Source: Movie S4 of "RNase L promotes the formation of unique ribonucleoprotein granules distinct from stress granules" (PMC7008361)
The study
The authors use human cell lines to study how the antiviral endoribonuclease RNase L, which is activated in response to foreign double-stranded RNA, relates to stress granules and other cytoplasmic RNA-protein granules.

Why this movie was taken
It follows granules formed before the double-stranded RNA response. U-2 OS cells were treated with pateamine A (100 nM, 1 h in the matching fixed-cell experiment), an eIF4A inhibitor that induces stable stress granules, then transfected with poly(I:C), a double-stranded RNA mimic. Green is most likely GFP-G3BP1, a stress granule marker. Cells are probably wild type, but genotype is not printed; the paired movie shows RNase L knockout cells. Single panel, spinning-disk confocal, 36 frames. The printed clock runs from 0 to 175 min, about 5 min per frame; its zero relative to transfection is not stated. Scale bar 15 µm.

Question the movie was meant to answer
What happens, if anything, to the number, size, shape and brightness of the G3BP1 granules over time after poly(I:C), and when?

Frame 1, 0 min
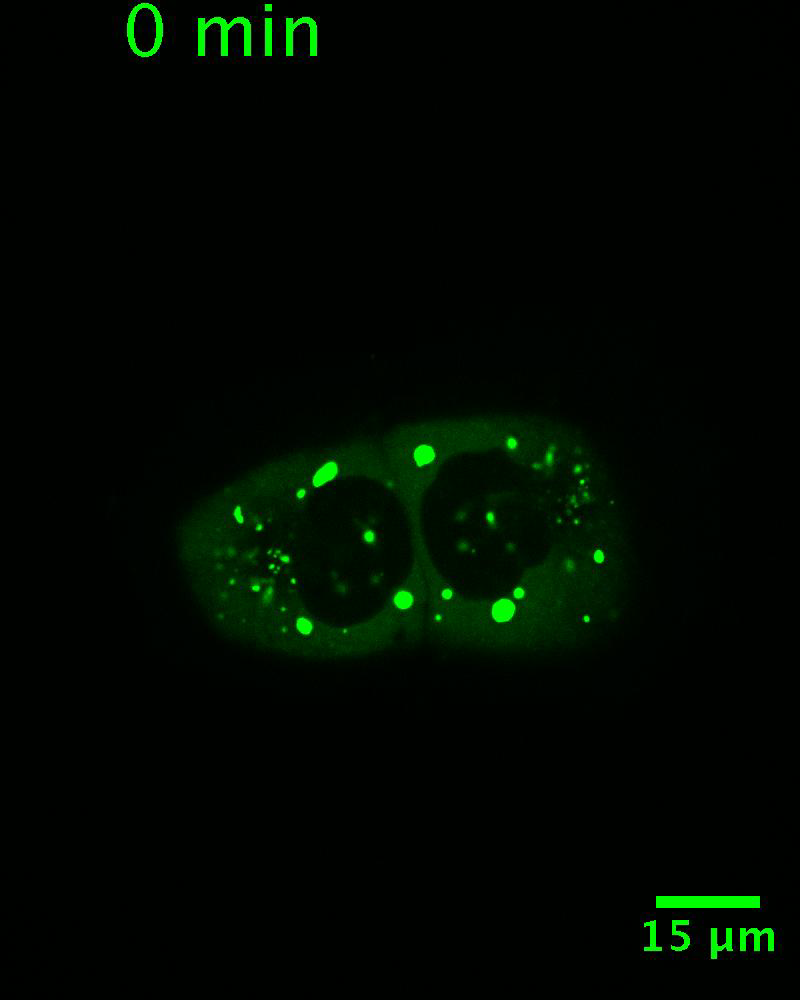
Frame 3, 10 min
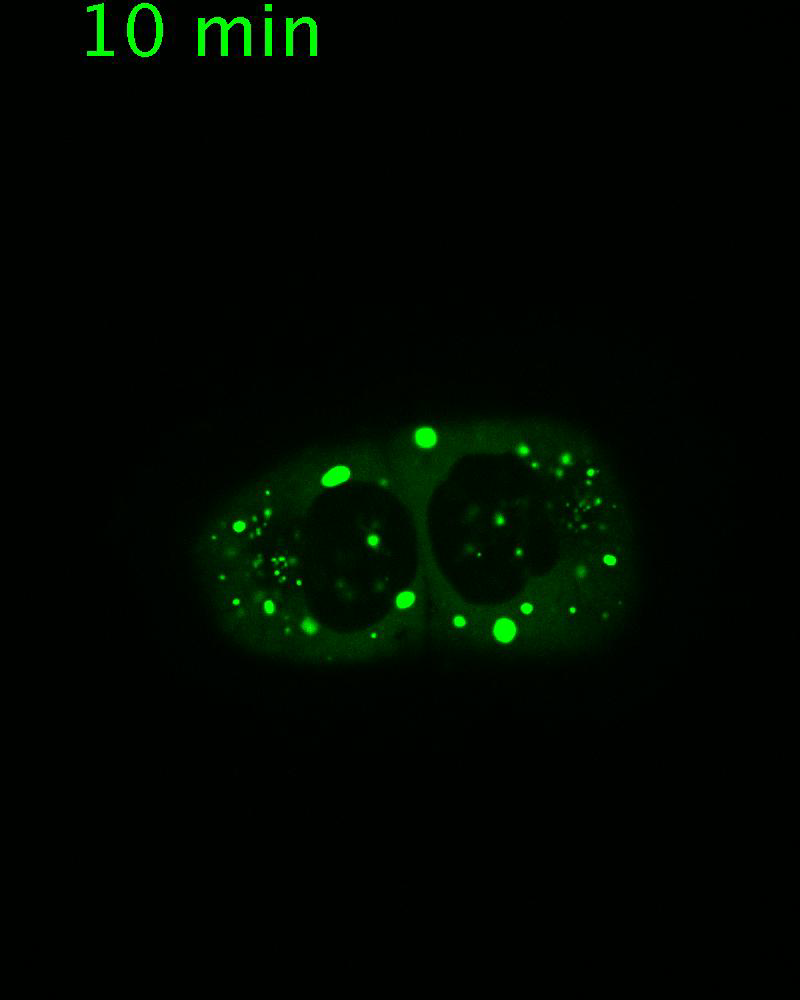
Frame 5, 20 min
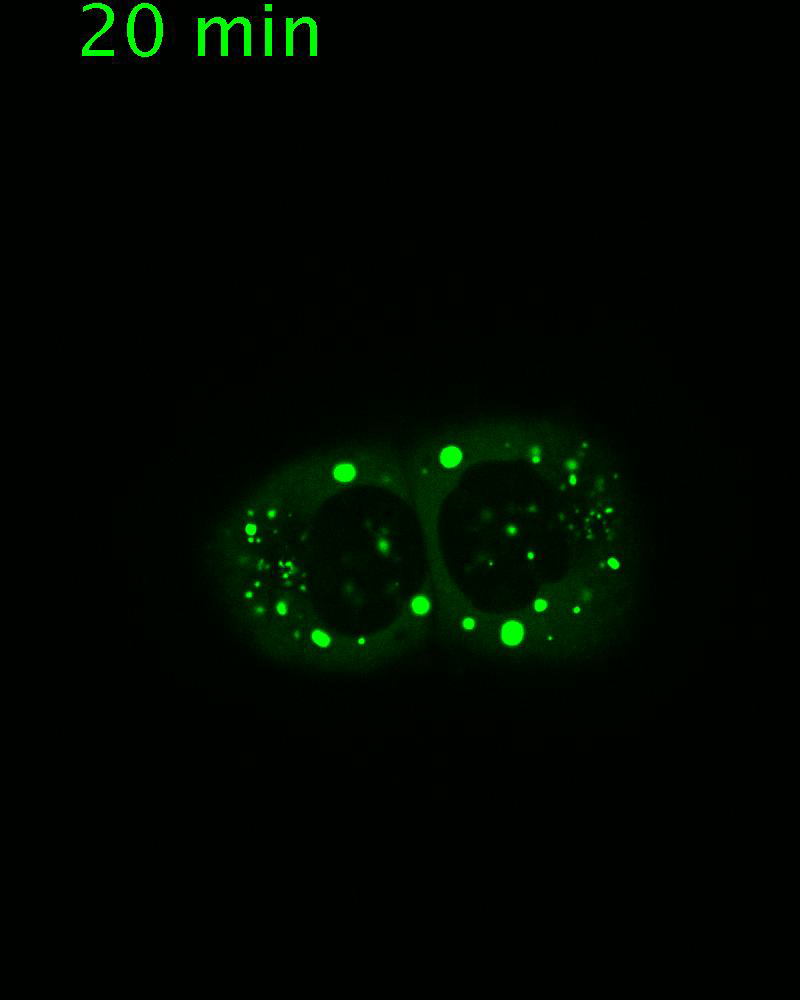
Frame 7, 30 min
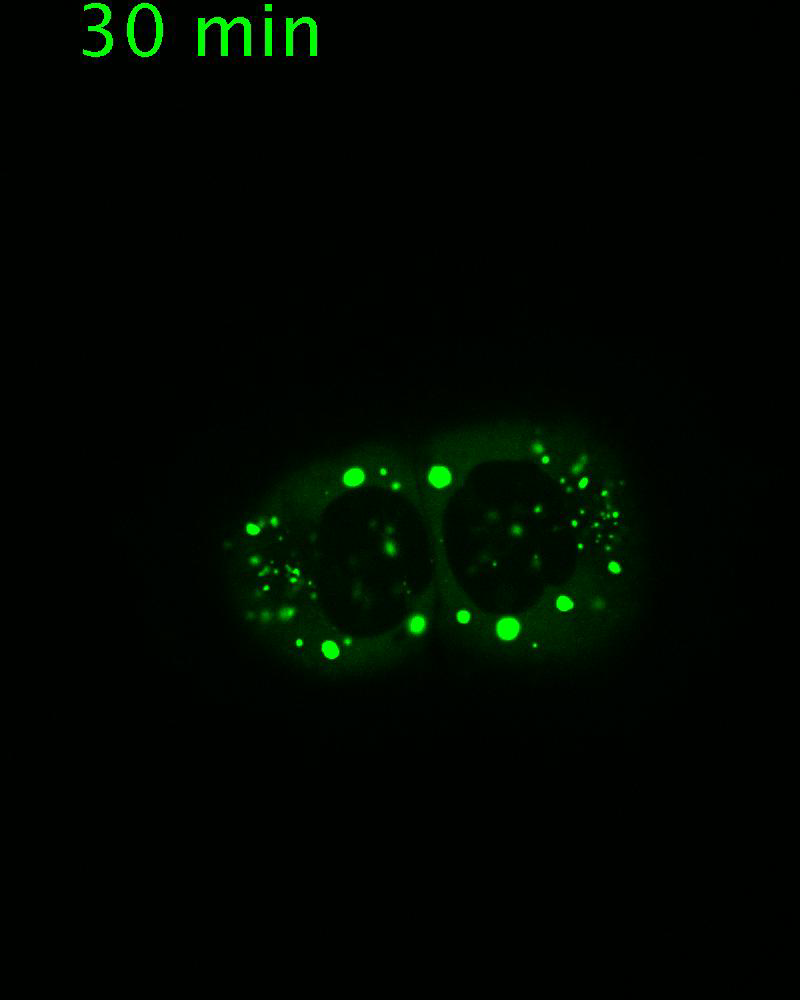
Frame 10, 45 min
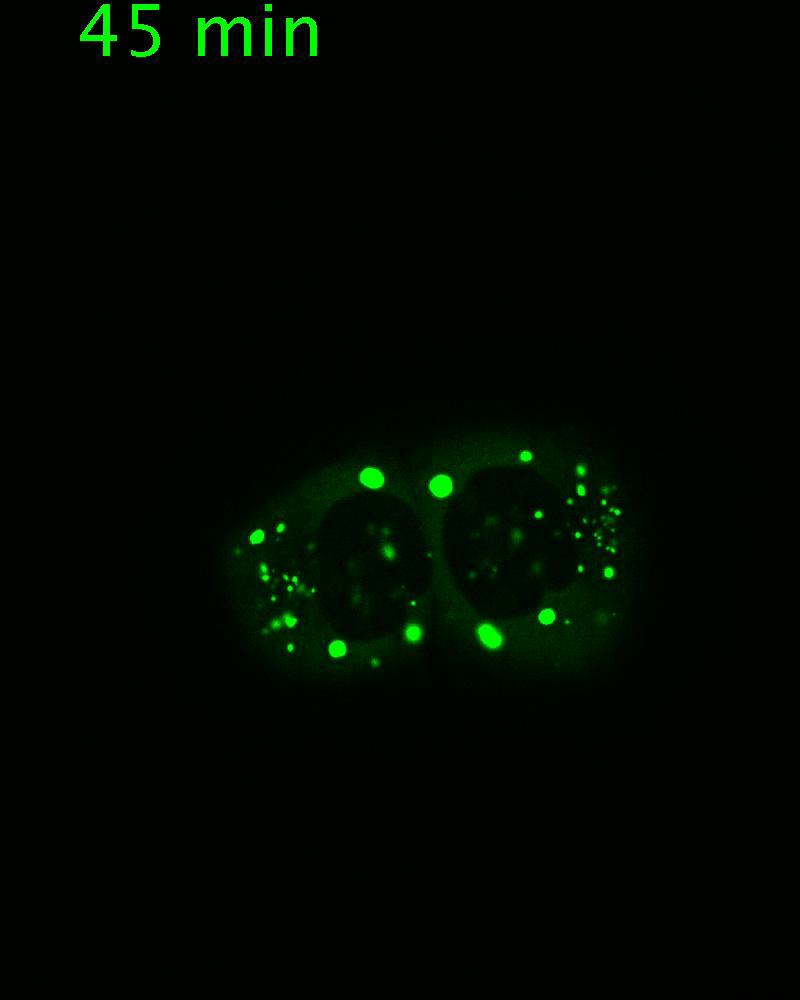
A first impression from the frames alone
A clustered population of fine G3BP1 puncta predates dissolution and survives it in the same region. Frames: many small puncta lie on the outer side of each nucleus from 0 min, rarely visibly coarsen despite crowding, and remain there at 175 min when large granules have shrunk or gone. Established: small RNase L-dependent bodies can remain after stress granules disassemble. Inference: because puncta were already here, not all late ones need be new RNase L-dependent bodies. Some may be a distinct G3BP1 population, for example tethered to an organelle or holding protected RNA, resistant to both fusion and dissolution. Individual puncta cannot be followed throughout, so replacement of one kind by another in the same place is possible.

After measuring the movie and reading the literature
Fine granule cluster persists, but is not resistant
Tiny G3BP1 spots sit beside each of two nuclei both before and after the large stress granules shrink, but all seven small spots that could be followed through the change lost more than 40% of their signal, so they do not look like a resistant population.

Two limits come first. There is no composition marker, so the identity of any spot is inferred; and of 20 small puncta present at 70 min only 5 have an unbroken track to 115 min. Everything below comes from two cells in one movie, plus the paired movie as a control.

Stress granules made with pateamine A shrink once double-stranded RNA activates RNase L. The first reader saw many fine G3BP1 spots on the outer side of each nucleus from the start, still there at the end, and proposed a separate population that neither fuses nor dissolves.

The location and persistence of the population are real. Small puncta lie mostly in the outer cytoplasm (28/37 at 10 min, 17/22 at 175 min). Their number goes from about 31 per frame to 17 at 90-100 min and 23 at the end, while large granules go from 8-12 to none.

The inferred resistance is not supported. In the first hour puncta become fewer, median granule signal rises and diffuse signal drops, which is growth. From 70 to 115 min, 7 of 7 followed small puncta lost more than 40% of their signal (median kept 0.40), and 7 larger granules kept 0.31. In the paired movie 0 of 8 small puncta did so. At least two larger granules were followed down to small-spot size, so not every late spot began as a fine punctum.

Several results pull the other way. Small-track signal also drifted down before dissolution (3 of 7 below 0.6 from 30 to 75 min), and nuclear spots dimmed during it (2,783 to 1,008), so the loss attributable to dissolution is less than the raw ratio. Late small puncta gained signal (1.66-fold, n=7), as new bodies would. Over 70-130 min larger granules lost proportionally more, so I do not claim equal loss at all sizes.

The paired movie, inferred to be the RNase L knockout, contains fine puncta throughout, and Fig. 3 shows small foci before poly(I:C). Small puncta are therefore part of the pateamine A response. The best reading, about 70%, is that they are small stress granules which lose material in the same period as large ones and end up mixed with remnants, perhaps with newly formed bodies.

The source paper already says granules shrink to the size of RNase L-dependent bodies rather than vanish, and earlier work saw large granules give way to small foci. The reader's caution that late puncta need not all be new is right; the separate resistant population is not supported.

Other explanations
1. Distinct tethered or protected population that resists fusion and dissolution. Seen for: stable outer location and similar counts before and after. Against: 7 of 7 followed small puncta lose signal, 0 of 8 in the paired movie; counts fall early as granules grow. The 15 of 20 unfollowed puncta leave room for a resistant subset, though survivors are the ones most likely to be followed. About 8%.
2. Replacement: early puncta vanish and new RNase L-dependent bodies form in the same area. For: counts dip to 17 then recover to 23; late small tracks gain signal 1.66-fold (n=7); the paper shows such bodies can form independently. Against: 5 of 20 detected puncta have unbroken tracks across the change, no worse than in other windows. About 17% as the main cause.
3. P-bodies or signal overlapping them. For: docking reported. No marker here. About 3%.
4. Focus, bleaching or threshold artefact. Against: diffuse signal rises as granule signal falls; nuclear spots stay about 18-22 per frame. For a partial role: nuclear spot median signal also falls from 2,783 to 1,008 between 75-80 and 115-135 min, so some of the loss of small-spot signal could be optical or a wider G3BP1 change. About 2%.

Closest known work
Nearest: PMC7008361 (source; opened). Same movie and same main result, small bodies left as residues of shrunken stress granules; it does not separate puncta that were small from the start. What is left as new is only that these early puncta also lose signal (7 of 7 followed). PMC5014549 (opened, excerpts): stress granule disassembly by large granules breaking into smaller foci, then clearance; different trigger, no RNase L. PMC11234502 (opened, excerpts): review stating that RNase L can lead to disassembly of pre-formed stress granules; no fine-puncta analysis. PMC13426940 and PMC7307175 (not opened; abstract openings only): RNase L-related granules in infection; not about pre-existing puncta.

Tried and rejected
Equal fractional loss at all sizes, stated as possible in my first draft, is dropped: it holds for 70-115 min (rho -0.12, n=14) but not 70-130 min (rho -0.71, p=0.015, n=11), and large granules are clipped. A first detector split saturated granules and a second confounded dim cytoplasm with nucleus; both were replaced by a check, whose left-nucleus mask is still imperfect at frames 13-15. Whole-movie tracking was rejected: 461 fragments, 42 lasting 8 frames or more. Survival by size was too sparse. Late narrowing of granule signal (SD of log10 0.60 to 0.31-0.33) was not read as a set size, because losing large granules and the detection floor would narrow it. A paired-movie run with no output was repeated.

